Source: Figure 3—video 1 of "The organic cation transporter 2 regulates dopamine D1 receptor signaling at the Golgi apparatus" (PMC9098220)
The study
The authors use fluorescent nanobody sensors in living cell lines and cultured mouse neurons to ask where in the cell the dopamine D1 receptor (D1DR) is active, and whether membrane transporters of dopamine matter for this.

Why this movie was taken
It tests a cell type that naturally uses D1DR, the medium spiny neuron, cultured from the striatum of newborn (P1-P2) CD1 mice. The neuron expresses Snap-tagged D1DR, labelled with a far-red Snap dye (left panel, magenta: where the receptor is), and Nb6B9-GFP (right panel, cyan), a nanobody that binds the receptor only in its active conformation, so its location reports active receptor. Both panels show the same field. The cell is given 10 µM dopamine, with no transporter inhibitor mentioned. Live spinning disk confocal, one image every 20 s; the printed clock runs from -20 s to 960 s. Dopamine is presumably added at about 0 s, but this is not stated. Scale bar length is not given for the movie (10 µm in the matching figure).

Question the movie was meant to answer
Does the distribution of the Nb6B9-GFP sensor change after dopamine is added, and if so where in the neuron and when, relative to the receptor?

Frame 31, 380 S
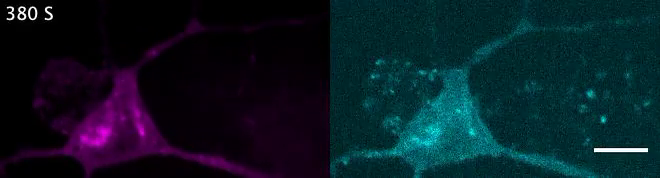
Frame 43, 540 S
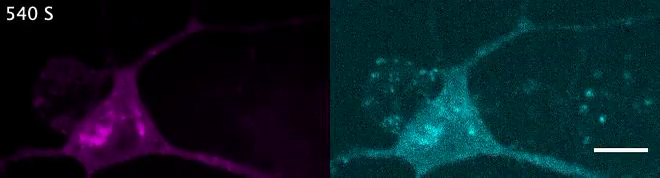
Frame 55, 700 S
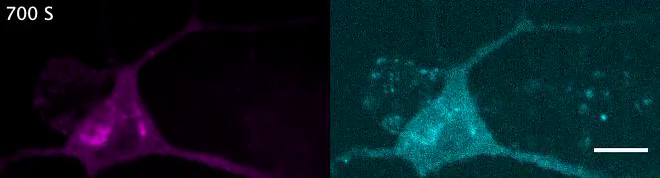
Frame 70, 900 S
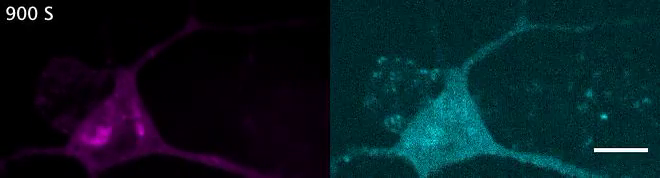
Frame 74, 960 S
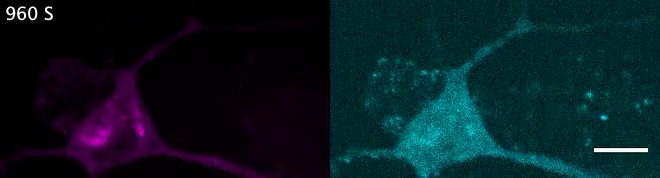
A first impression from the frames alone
Active-receptor signal on internal membranes declines to a lower level while the receptor stays in place. Frames: Nb6B9-GFP is clearly concentrated on the large pool from about 320 to 560 s, loses contrast from about 600 s and is a diffuse haze after about 760 s, while the cytosol brightens again. D1DR still marks the same compact pools. Knowledge: GRK- and arrestin-type shut-off is best described for surface receptors, and how Golgi-type receptors are turned off is much less settled. Inference: dopamine in the lumen may fall (oxidation, metabolism, export), resident receptors may desensitize, or Gs or arrestin may displace the sensor. Ending on a reduced level rather than at zero could mean a balance or two receptor populations. Bleaching would not brighten the cytosol.

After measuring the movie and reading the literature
Golgi dopamine-receptor signal fades while receptor stays
In the one striatal neuron filmed with dopamine alone, the sensor for active D1 receptors gathers on internal (probably Golgi) membranes for about eight minutes and then loses roughly half to two thirds of that gain, although the receptor itself stays where it was; the cause is untested.

The tests that would settle generality and cause could not be run: there is no second dopamine-only neuron, vehicle control, z-stack, dopamine re-addition or inhibitor. What follows is one cell.

In that neuron (1 of 1), dopamine drives the active-receptor sensor onto receptor-rich internal membranes and the sensor later partly leaves. Sensor in the large pool relative to cytosol goes from 1.17 to 2.21 at 400-520 s, then 1.53 by 860-960 s. A second pool matches and a third, apical group changes weakly the same way. The fall starts near 490-510 s and removes 48-60% of the gained pool-minus-cytosol signal, depending on the baseline.

The receptor stays. Its share in the pool is constant or slightly up while the far-red signal dims throughout, as a bleaching dye would. Sensor in the receptor-poor, probably nuclear patch falls and then recovers, as release of sensor predicts and GFP bleaching does not. Blur that flattens the sensor also flattens the receptor, which stays sharp. Against this clean picture, soma signal rises with flat dendrites, some debris dims slightly, and the cell shifted at 20-40 s, so a contribution from cell shape remains possible.

The cause is untested. One MSN given SKF81297 after imipramine and dopamine holds its sensor for about 900 s by one measure, with a late dip by another. One HeLa cell in dopamine and one in SKF81297 show no fall. I lean to loss of dopamine at the internal receptor (about 40%) over receptor desensitization (about 25%). A transient edge signal in HEK cells would also fit receptor-level shut-off. MAO-A control of internal beta1 receptors in heart cells is the nearest precedent; Golgi desensitization was called unknown in 2021.

The source paper does not report the fall. Its panel of this cell ends at 120 s, and its 12-neuron mean plateaus to 1000 s, which speaks against a general decline. Sensor divided by receptor dye falls only 6% in this cell, so such a plot could miss a fall, but that is not evidence that other cells have one.

Thus the observation is sound in one cell and the rest is open. The cheapest next step is to reanalyse the authors' neuron movies as pool/cytosol sensor ratio without dividing by the dye, then re-add dopamine at 800 s with and without MAO/COMT inhibitors.

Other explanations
1. Receptor-level shut-off (GRK, arrestin, phosphorylation), about 25%. For: minutes time scale, receptor stays. In HEK + dopamine the edge sensor peaks at 20 s (1.07) and is back near baseline (about 0.72) by 260 s, as surface shut-off or agonist loss might give, although it rises again later and the cell spreads. Against: SKF81297 holds in 1 MSN and 1 HeLa cell, but the agonist differs; Golgi delta-opioid receptor recruits no arrestin (PMC8208814), another receptor.
2. Displacement of the nanobody by Gs, or competition for sensor, about 10%. For: Nb80-type nanobodies bind the G-protein region. Against: free sensor seems to rise as the pool falls; in HeLa, Nb37 and Nb6B9 rise together.
3. Cell shape, thickness or a sensor-channel focus change, about 15%. For: soma mean and neck rise with flat dendrite, debris dims slightly; one plane, no vehicle. Against: pool signal itself drops, receptor contrast holds, common blur cannot reproduce it. Added haze and a focus change in the GFP channel alone were not simulated.
4. Several together or unknown, about 5%. GFP bleaching (cytosol brightens) and receptor leaving the pool (D1DR pool/soma constant) together about 5%.

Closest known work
Nearest: PMC9288959 (opened by passages): OCT3 and MAO-A set catecholamine at internal beta1 receptors in heart cells; removing MAO-A raises SR PKA signalling to epinephrine, not dobutamine. Same: removal of ligand limits an internal catecholamine receptor. Differs: receptor, organelle, cell, kinase readout over 400 s; in the passages read, no fall of active receptor over time.
PMC9098220 (source, opened): same movie; reports the rise only.
PMC8208814 (opened by passages): Golgi delta-opioid receptor in PC12 cells binds Nb39, not arrestins; says the impact of Golgi location on desensitization is not known. Differs: receptor, agonist; no decline reported in passages read.
PMC6726460 (abstract only): Golgi beta1 receptors in myocytes.
Left as new: a late partial loss of the active-receptor sensor from internal D1DR pools in one neuron with receptor retained. Ligand clearance as a mechanism would not be new in kind. Seven searches (25-27, 30-32, 35) found no such report; they match titles and abstracts only.

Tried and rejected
GFP bleaching, display rescaling, drift, common defocus and receptor dispersal were tested and do not explain the fall. Rim: edge signal rises at 40-100 s then sits near 0.75 of inner signal with no late fall; this cell has no clean plasma-membrane profile, so surface shut-off cannot be judged. HEK+OCT2 was dropped because focus is lost. In the second MSN, the D1DR-based mask dips late; the brightest-sensor-pixel measure does not, but it is biased upwards and has its own anomalies: under imipramine plus dopamine it reads 2.95 at 180 s, falls to about 2.5 by 420 s, glitches to 1.8 at 500 s and returns to about 3. That early rise and fall is not read as Golgi activation, and it shows the limits of the measure. The SKF81297 addition time (about 1050-1150 s) is inferred from the response.

